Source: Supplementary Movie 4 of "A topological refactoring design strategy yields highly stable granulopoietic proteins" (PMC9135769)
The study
The authors redesign the human cytokine G-CSF, keeping its main receptor-binding surface but rearranging and shrinking the rest of the protein, and test the designs on cells. NFS-60 is a mouse haematopoietic cell line routinely used to measure proliferation in response to G-CSF.

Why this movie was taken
It is one of four time-lapses of NFS-60 cells: PBS only, recombinant human G-CSF (10 ng/mL), design Boskar3 (4 µg/mL) and, here, design Boskar4 (4 µg/mL). Label-free greyscale images from an IncuCyte S3 live-cell system, ×10 objective, 37 °C; no fluorescent marker. Three panels side by side, each with its own clock and scale bar; they are probably replicate wells or fields, but this is not stated. The field label appears to read 1.75 × 1.29 mm; the scale bar appears to be about 400 µm. Printed clocks run from 0 d 12 h to 9 d 20 h, about 4 h per frame on average; the caption says 136 h, which does not match.

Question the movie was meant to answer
Does the number of NFS-60 cells change over days with Boskar4, and if so, when and by how much?

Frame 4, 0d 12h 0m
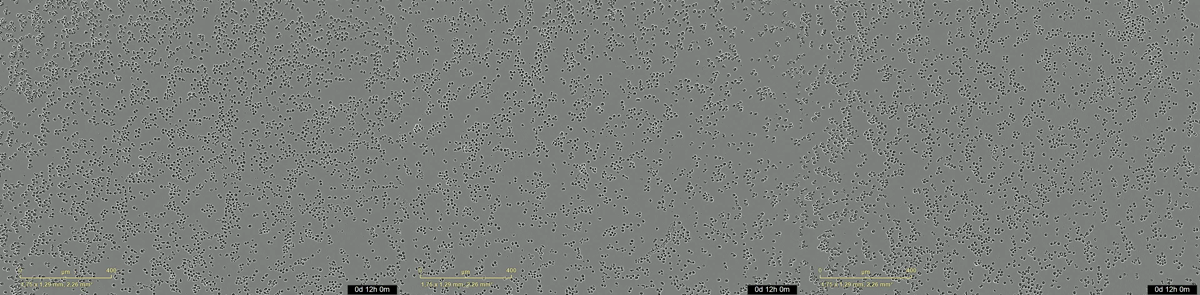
NFS-60 cells are mouse myeloid precursors that grow in suspension and depend on cytokine for survival as well as division. In related work, G-CSF draws two copies of its receptor together at the cell surface, so the JAK kinases bound to their tails activate each other and signal through STAT3/STAT5, Ras-ERK and PI3K-Akt. These pathways drive the cells into the cycle and hold off apoptosis; without cytokine, such cells usually stop dividing and die within days. Boskar4 keeps G-CSF's main receptor-binding surface on a smaller, rearranged scaffold. Related work says it grips the receptor through that one site, whereas G-CSF pairs receptors through two (PMC12628175), so the test is whether one site, at 4 µg/mL, can still activate the receptor well enough to sustain growth.

The cells settle and redistribute over the first 4 h, when the middle and right panels gain many of theirs. By 12 h they are a sparse population in all three panels: small, round and mostly separate, with sharp dark centres and bright rims, as expected of largely intact cells. They lie singly, in pairs, and in short chains or loose groups, with bare floor between them. Pairs could be recent daughters or chance neighbours, and the local crowding probably reflects uneven settling. Little debris is visible, and cell number stays level or dips by a few per cent from 4 h to 12 h, so neither net growth nor widespread death has begun.

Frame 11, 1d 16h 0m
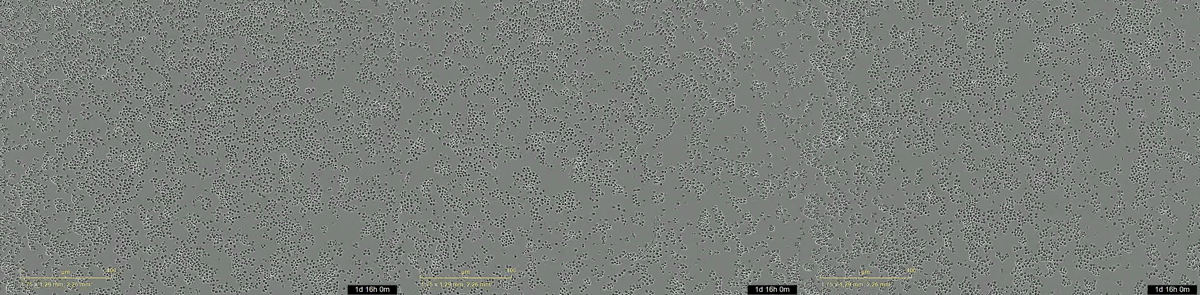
The NFS-60 cells are now multiplying. By 1 d 16 h all three panels hold about one and a half times as many cells as at 12 h. Cell number is flat until about 16 h, begins to rise by 20 h, is up about an eighth at 1 d and climbs steadily from there. A gain of half means that many cells, but probably not all, have divided once. Late settling or drift hardly explains a sustained rise of the same size in every panel.

Short chains and loose groups have grown into patches of tens of cells with bare floor between them. This would fit daughters staying near their mothers in still medium, though drifting and weak sticking may also gather cells. The cells remain round and intact, with no obvious build-up of debris, so division is outpacing death.

In the PBS movie the count instead falls by about a fifth over the same 28 h. Carried-over cytokine signalling therefore does not sustain growth without ligand, and the rise here fits Boskar4 activating the G-CSF receptor.

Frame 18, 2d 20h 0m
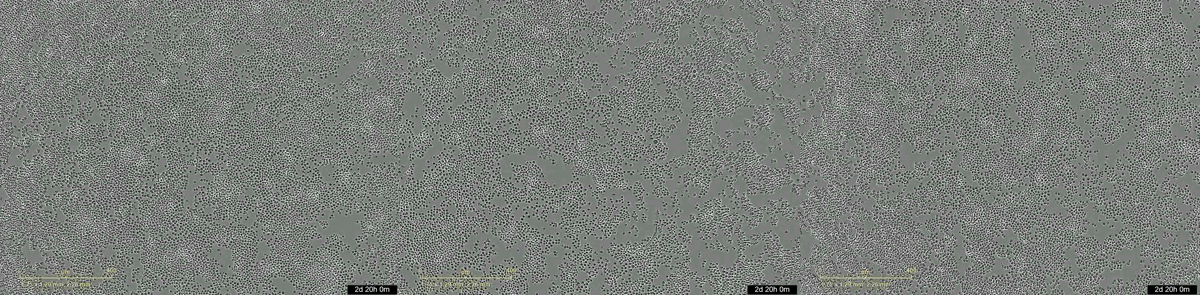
The NFS-60 cells keep dividing and cover most of the floor in all three panels. The cells that can still be told apart number 1.4 to 1.65 times those of 28 h earlier, and 2.0 to 2.5 times those at 12 h; over the second day the pace was about one doubling in 36 h. Patches widened up to about 2 d and then fused between 2 d 8 h and 2 d 16 h, leaving bare islands. Bright, blurred spots within the sheet suggest that cells are piling on one another, so these gains are lower limits and covered area underestimates number. The middle panel keeps larger gaps, in line with its sparser start.

Most resolvable cells remain round and intact, with no obvious wave of debris. Untreated cells in the PBS movie are 20 to 30% fewer at this time than at 12 h, so carried-over cytokine does not explain the growth, and continuing receptor activation by Boskar4 does. Activated G-CSF receptors are known to be internalised and then degraded or recycled (PMC9402976), so a persistent signal probably needs recycled or newly made receptors and ligand still in the medium.

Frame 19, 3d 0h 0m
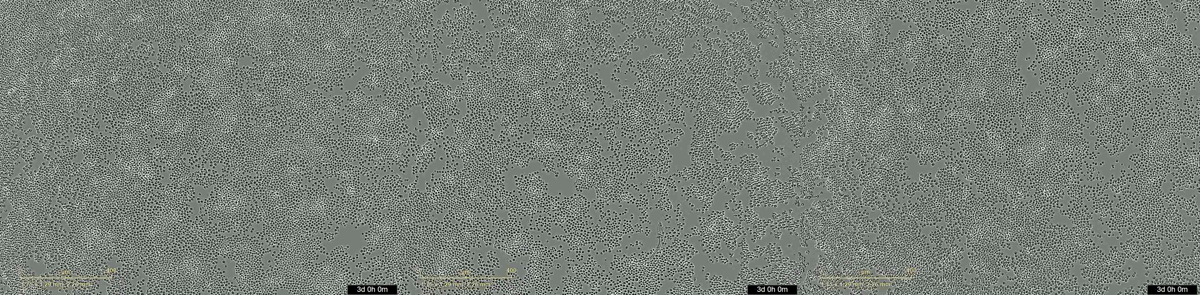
The NFS-60 sheet gains a few cells over these 4 h, with no clear change of pace. Bare floor shrinks by about a quarter in the middle panel and by more than a third in the other two as islands narrow, although the largest keep much of their outline. At the earlier rate of roughly one doubling in 36 h, 4 h should add only about 8% more cells, and the cells that can be told apart rise by 5 to 9%, so this filling fits continued division. Cells stacked above the floor would escape both measures.

The same islands keep their arrangement relative to one another, so the cells hardly mix. Their shared displacement, the same in all three panels, is the field being re-imaged at a small offset, not cells migrating. This stability fits daughters staying near their mothers, with division next to a gap probably helping to close it.

Cells along the gap edges remain round and intact, with no obvious debris. Survival signalling therefore appears to hold at three days, and crowding has not visibly caused widespread death.

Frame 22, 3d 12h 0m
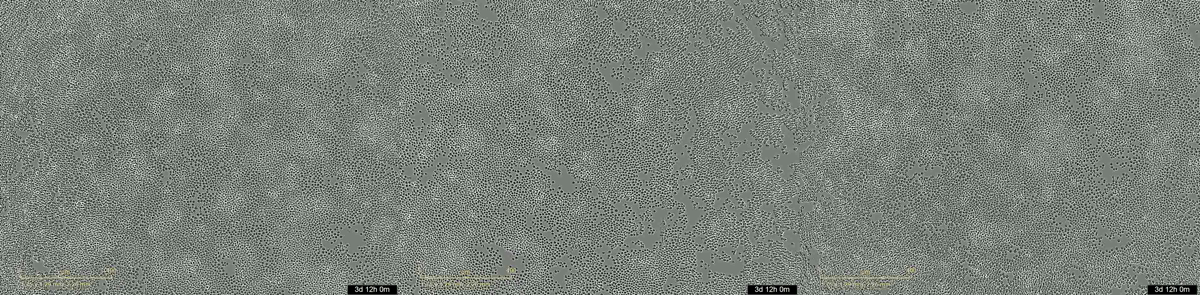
The NFS-60 cells are still multiplying at 3 d 12 h. Over these 12 h the bare islands shrink step by step and bare floor falls by more than half in every panel. Small islands close, while the largest keep their places and mostly lose their margins. The middle panel remains the most open.

Much of the gain is probably inside the sheet, where cells pack more closely and the bright, blurred patches widen and merge, as expected if more cells lie on top of others. Large gaps persisting beside such crowding suggest that these suspension cells do not actively spread into free space, and that daughters mostly crowd or stack locally. At the earlier pace, 12 h would add about a quarter more cells, but overlap prevents checking this.

Gap-edge cells stay large, round and dark-centred without obvious debris, consistent with continuing Boskar4 signalling and no visible nutrient limit yet. The cells' look matters more than the missing debris: untreated cells in the PBS movie also leave little debris, but by now are smaller and paler and sit in nearly fixed clusters.

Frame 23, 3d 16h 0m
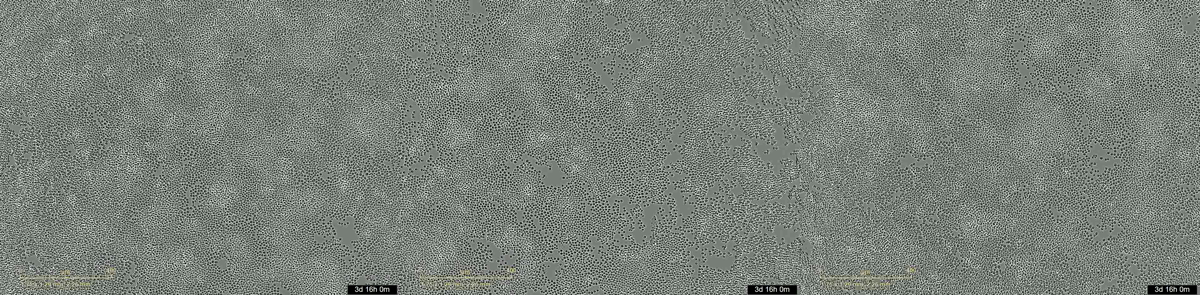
The NFS-60 population is probably still growing at 3 d 16 h, but only slightly more cells are visible than 4 h earlier. Several small bare islands narrow, and a few nearly close as cells occupy their margins, continuing the filling seen up to 3 d 12 h. The largest gap in the most changed area does not clearly shrink. The few cells inside it are arranged differently, so these loosely held suspension cells can probably be nudged by neighbours or by slight movement of the medium. Local shifting could therefore account for some of the closure, alongside division.

The larger islands keep their relative positions, so the sheet as a whole is not remixing. Cells around them remain round, with sharp dark centres and no obvious debris, so survival signalling still appears intact. Within the densest patches, overlap blurs single cells, so these 4 h cannot show whether division is slowing there as the cells share medium and ligand.

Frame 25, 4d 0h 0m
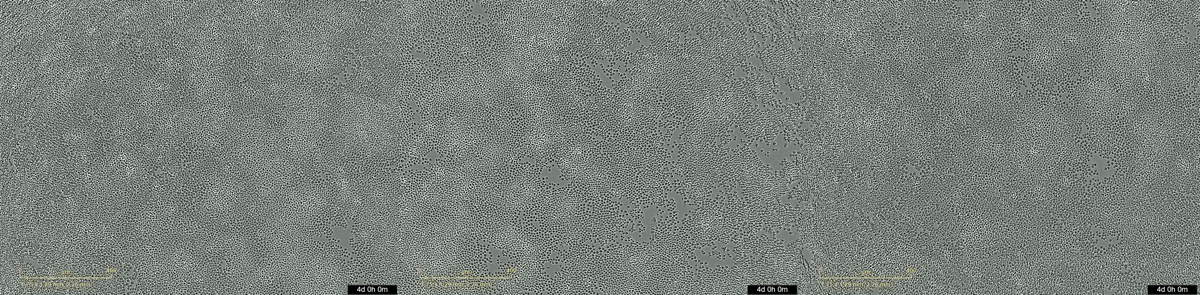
The NFS-60 cells probably keep multiplying up to 4 d, now mainly by packing into a sheet with little free floor left. Over 8 h the remaining bare floor roughly halves in all three panels. In the most changed area, a double gap loses one lobe by 3 d 20 h and the other then shrinks, while a longer gap is broken up by cells that partly rearrange by 4 d. One island in the right panel stays open as its scattered cells regroup around it, so local shifting again contributes alongside division.

Within the sheet, the cells look more evenly crowded and the bright patches less distinct, especially in the right panel. Crowding between the piles would do this, though a small focus change could too. The earlier pace predicts about a sixth more cells in 8 h, which overlap makes uncheckable.

Gap-edge cells remain round and sharp-centred without obvious debris, so survival signalling, presumably through Boskar4-bound receptors, appears to hold despite rising demand on nutrients and ligand.

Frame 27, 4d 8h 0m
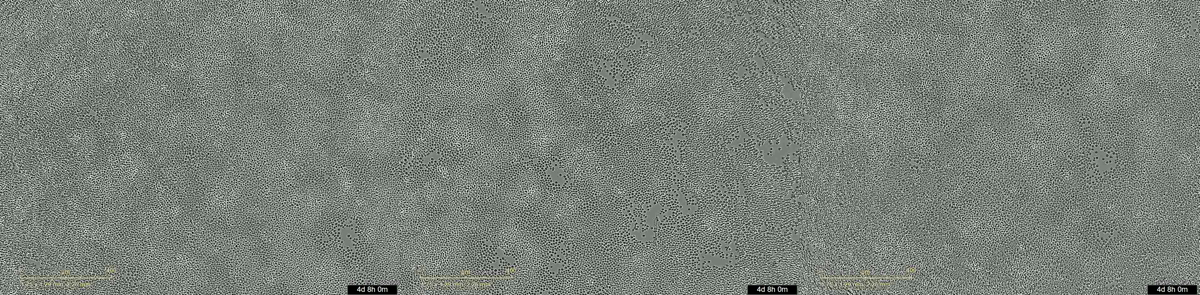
The NFS-60 cells probably go on adding to the sheet up to 4 d 8 h, but floor cover is now close to saturated and says little about the rate. In the most changed area, one remaining gap shrinks mostly by 4 d 4 h and is only a sliver by 4 d 8 h. The left panel's largest gap narrows by about a third and takes in a lone cell, while in the middle panel several islands narrow but the largest persist. The right panel's island stays partly open with cells scattered inside, so closure is uneven and local shifting still contributes.

Suspension cells of this kind generally lack strong contact inhibition, so a full floor need not stop division; new daughters can stack. The limit is more likely to be nutrients, acidification or depletion of Boskar4, and none is evident yet: cells at the gap edges remain round and sharp-centred, without obvious debris. Slower division hidden by overlap cannot be excluded.

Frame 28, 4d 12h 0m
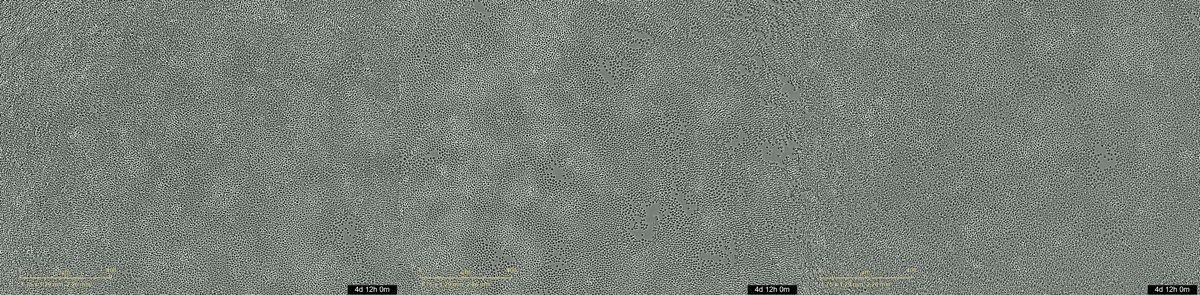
The NFS-60 cells probably gain only slightly by 4 d 12 h, with no clear change of state. The left panel's largest gap, in the most changed area, is split as cells come in from its margins, and the lone cell inside no longer stands apart. A second small gap nearby, at the adjoining edge of the middle panel, stays open. The middle panel's more open side also looks a little fuller, so division probably continues there, while cells in its own largest gaps mainly change places.

Elsewhere the sheet is finely packed and single cells are harder to resolve, as expected if daughters are wedging between or settling on their neighbours; a small focus change could add to this. The expected gain of about 8% in 4 h would be hidden by such overlap, so neither steady growth nor the start of a plateau can be shown.

Gap-edge cells remain round and dark-centred without obvious debris, so neither ligand nor nutrient shortage has visibly cost survival.

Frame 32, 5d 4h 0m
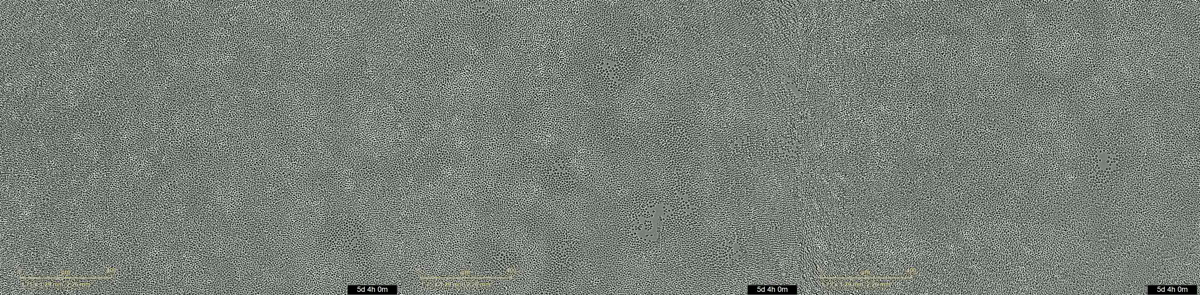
The NFS-60 cells still fill in the sheet up to 5 d 4 h, but slowly, and growth may now be easing. The left panel's last gap closes to a loose patch of separate cells, and the middle panel's open side packs in gradually, mostly by 5 d. The middle panel's main gap and the right panel's small island persist, with cells regrouping in and around them. A thin line, probably a fibre or scratch, runs along one edge of the middle panel's gap and could itself keep cells out. At the earlier pace, 16 h would add about a third more cells. So little closure hints at slower division, although stacking could hide much of the gain.

The middle panel's bright patches fade into a more even texture, as if the spaces between piles are filling too, though focus may contribute. In the most changed area, the packed cells flicker between arrangements without a clear trend.

Cells at the remaining gaps stay round and dark-centred, with no obvious debris. Survival signalling therefore appears to hold at five days, while nutrients, acidity or Boskar4 supply could be starting to limit division.

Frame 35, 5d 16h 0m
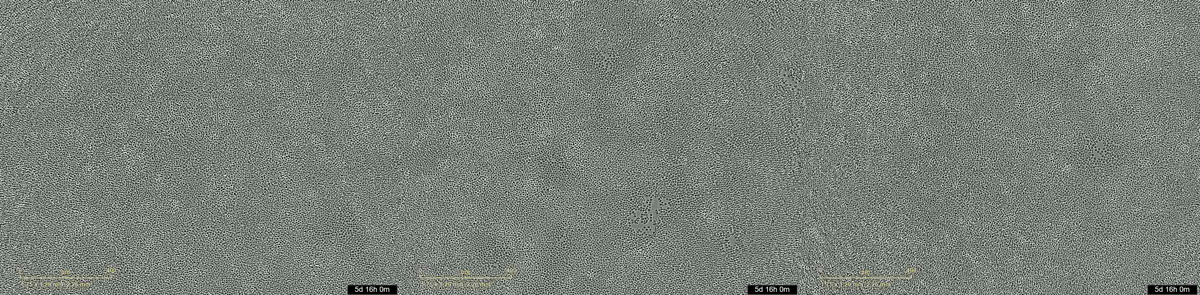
The NFS-60 cells are still filling the last loosely packed parts of the sheet up to 5 d 16 h, so the population is probably still growing, though slowly. In the right panel, the small island that had stayed open holds more cells by 5 d 12 h and is nearly closed at the end. The middle panel's looser patches blend into the sheet, mostly by 5 d 12 h, while its main gap fills only partly as cells regroup inside it. The left panel's last loose patch now packs in as well.

The earlier pace predicts about a quarter more cells in 12 h. Stacking could hide that, and the densest area shows no trend, so slowing is neither shown nor excluded. Closure without visible debris, and with dark-centred cells still at the gap edge, argues against substantial net death. Boskar4 therefore probably still supports survival, even if shared nutrients are beginning to limit division.

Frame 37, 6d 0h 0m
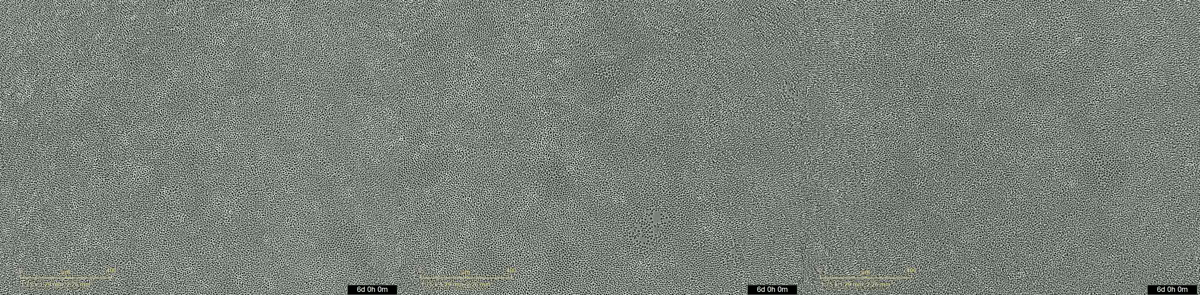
The NFS-60 cells close most of the last free floor by 6 d, so the population is probably holding or still growing slowly. In the right panel's small island, cells occupy most of the remaining bare spots by 5 d 20 h and pack more closely by 6 d, leaving only a slightly looser patch. The middle panel's main gap also fills further but stays partly open, and a loose patch near that panel's right edge closes mostly by 5 d 20 h.

Division near the gaps could supply these cells, but so could piled neighbours slumping sideways into a single layer, which adds cover without adding cells. Closure is therefore weak evidence of division now, and the packed sheet elsewhere shows no trend beyond flicker.

In the loosest patches, where single cells can still be seen, they remain round and dark-centred, with no obvious debris. Boskar4 therefore probably still supports survival at six days, though death hidden within the layers cannot be excluded.

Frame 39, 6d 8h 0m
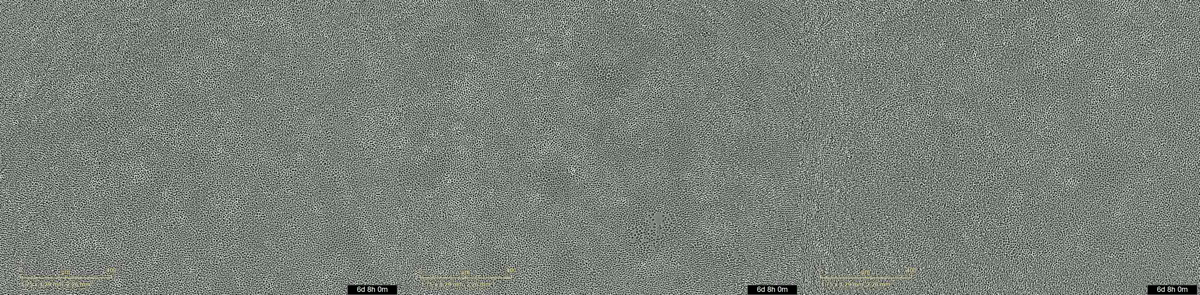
The NFS-60 population shows no clear change of state between 6 d and 6 d 8 h: the sheet holds, with only slight further filling. In the right panel, the last looser patch blends into its surroundings, mostly by 6 d 4 h. The middle panel's main gap keeps a small bare area while the cells in it regroup, and the looser patch above it persists. Elsewhere the packed cells only flicker between arrangements.

At the early pace, 8 h would add about a sixth more cells, which stacking could hide, so this steadiness may mean slow growth, or a plateau in which division roughly balances any loss. The closed sheet alone is weak evidence of survival, because in the PBS movie most cell bodies stay in place for days without breaking up. Cells in the remaining gap are better evidence: they stay round, keep changing places and have centres as dark as at the start, unlike the paler untreated cells. Survival signalling therefore probably persists, whether or not nutrients, acidity or remaining Boskar4 now limit division.

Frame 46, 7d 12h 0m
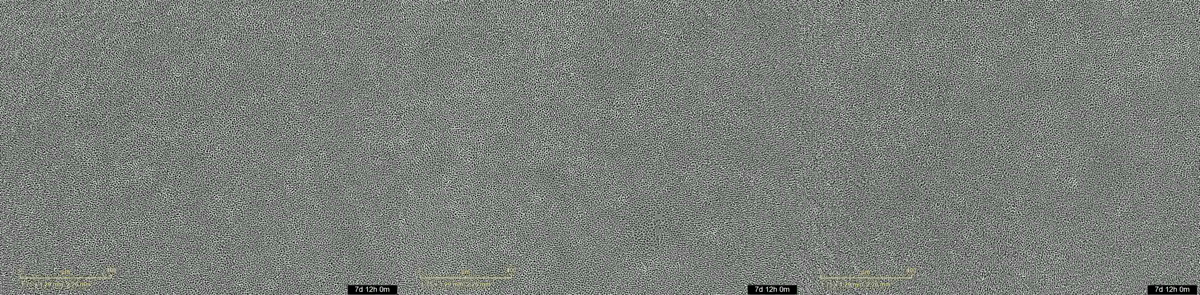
The NFS-60 population holds as a closed sheet through 7 d 12 h, with slow levelling and no visible collapse. The middle panel's main gap narrows slowly from about 6 d 12 h to a mere sliver by 7 d, as cells crowd in; it remains recognisable to 7 d 12 h as a loose patch of separate, dark-centred cells. The brighter patches in that panel and in the most changed area gradually become less distinct, while the cells inside mostly flicker between arrangements. Daughters filling between piles would do this, but so would piled cells slumping sideways; focus, and compression in the final frame, may add to the evenness.

At the early pace, 28 h should add about 70% more cells. No comparable thickening is evident, which makes slowed division or a plateau more likely, though stacked layers still prevent a count. Nutrient depletion, acidification or loss of Boskar4 could each slow the cycle, and the frames cannot separate them. In the loose patch the cells still look healthy, so survival signalling probably persists there; elsewhere single cells are too poorly resolved to judge.

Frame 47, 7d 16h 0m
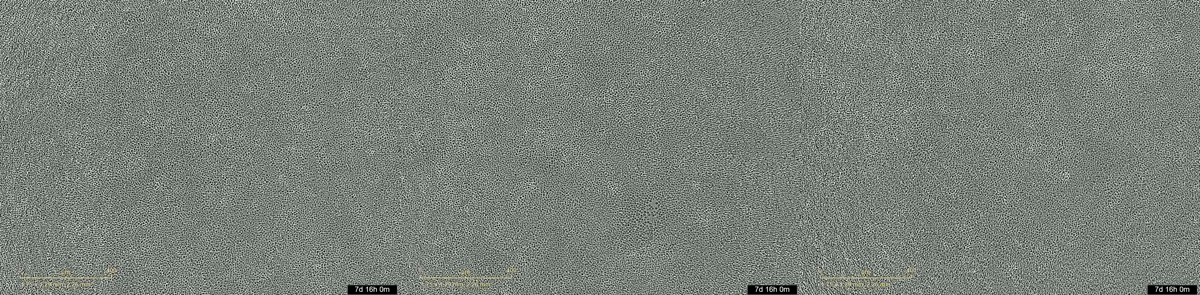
The NFS-60 sheet shows no clear change of state over these 4 h. It remains closed in all three panels, with no visible wave of debris. Much of the apparent difference comes from the coarser compression of the 7 d 12 h frame; the packed cells again show as fine dark centres with bright rims, so the loss of cell detail then was not a sign of failing cells. The middle panel's looser patch keeps its place, and its separate cells are still round and dark-centred.

At the early pace, 4 h would add only about 8% more cells, which stacking would hide. The frames therefore fit either slow division or a plateau in which births roughly match losses. Boskar4 signalling probably still keeps most cells alive, but whether the receptor remains strongly activated, or nutrients and acidity now limit the cycle, cannot be told from a saturated sheet.

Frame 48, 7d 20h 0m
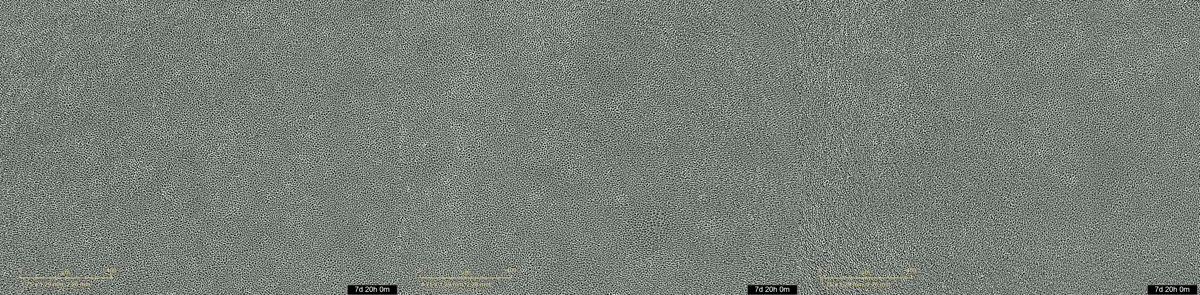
The NFS-60 sheet again shows no clear change of state at 7 d 20 h: it stays closed in all three panels, and the packed cells only flicker between arrangements. The middle panel's looser patch is still recognisable in the same place. A patch that neither clearly fills nor widens suggests that net local growth is now small, although a gain of about 8%, expected at the early pace, could still be hidden by stacking.

Along one side of the right panel the cells look coarser and higher in contrast. Local piling could do this, but so could a tilt in focus, so I would not read it as a change in the cells.

The closed sheet and lack of debris do not by themselves prove survival, since untreated cells in the PBS movie also stay in place without breaking up. The separate cells in the loose patch still look round and dark-centred, so survival signalling through Boskar4 probably still holds, with division slow or roughly balanced by loss.

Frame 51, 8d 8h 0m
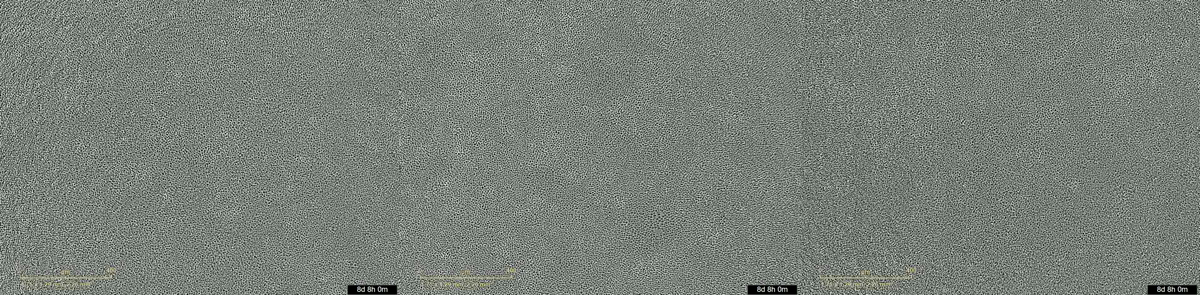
The NFS-60 sheet holds through 8 d 8 h with no clear change of state. It stays closed in all three panels, and the middle panel's looser patch remains in place, though fainter by 8 d 8 h. The brighter, piled patches perhaps level slightly, but by little more than the flicker between frames. The coarse band along one side of the right panel weakens and returns within hours, and a similar band comes and goes in the left panel. Cells are unlikely to pile up and disperse that fast, so this strengthens the focus explanation.

At the early pace, 12 h would add about a quarter more cells. The lasting loose patch fits little net growth, probably a plateau set by nutrients, acidity or remaining Boskar4, but stacking still prevents a count. No wave of debris appears, but an intact sheet cannot show that every cell is alive or that the receptor is still strongly activated: dying cells could stay wedged among their neighbours, as untreated cells stay in place in the PBS movie.

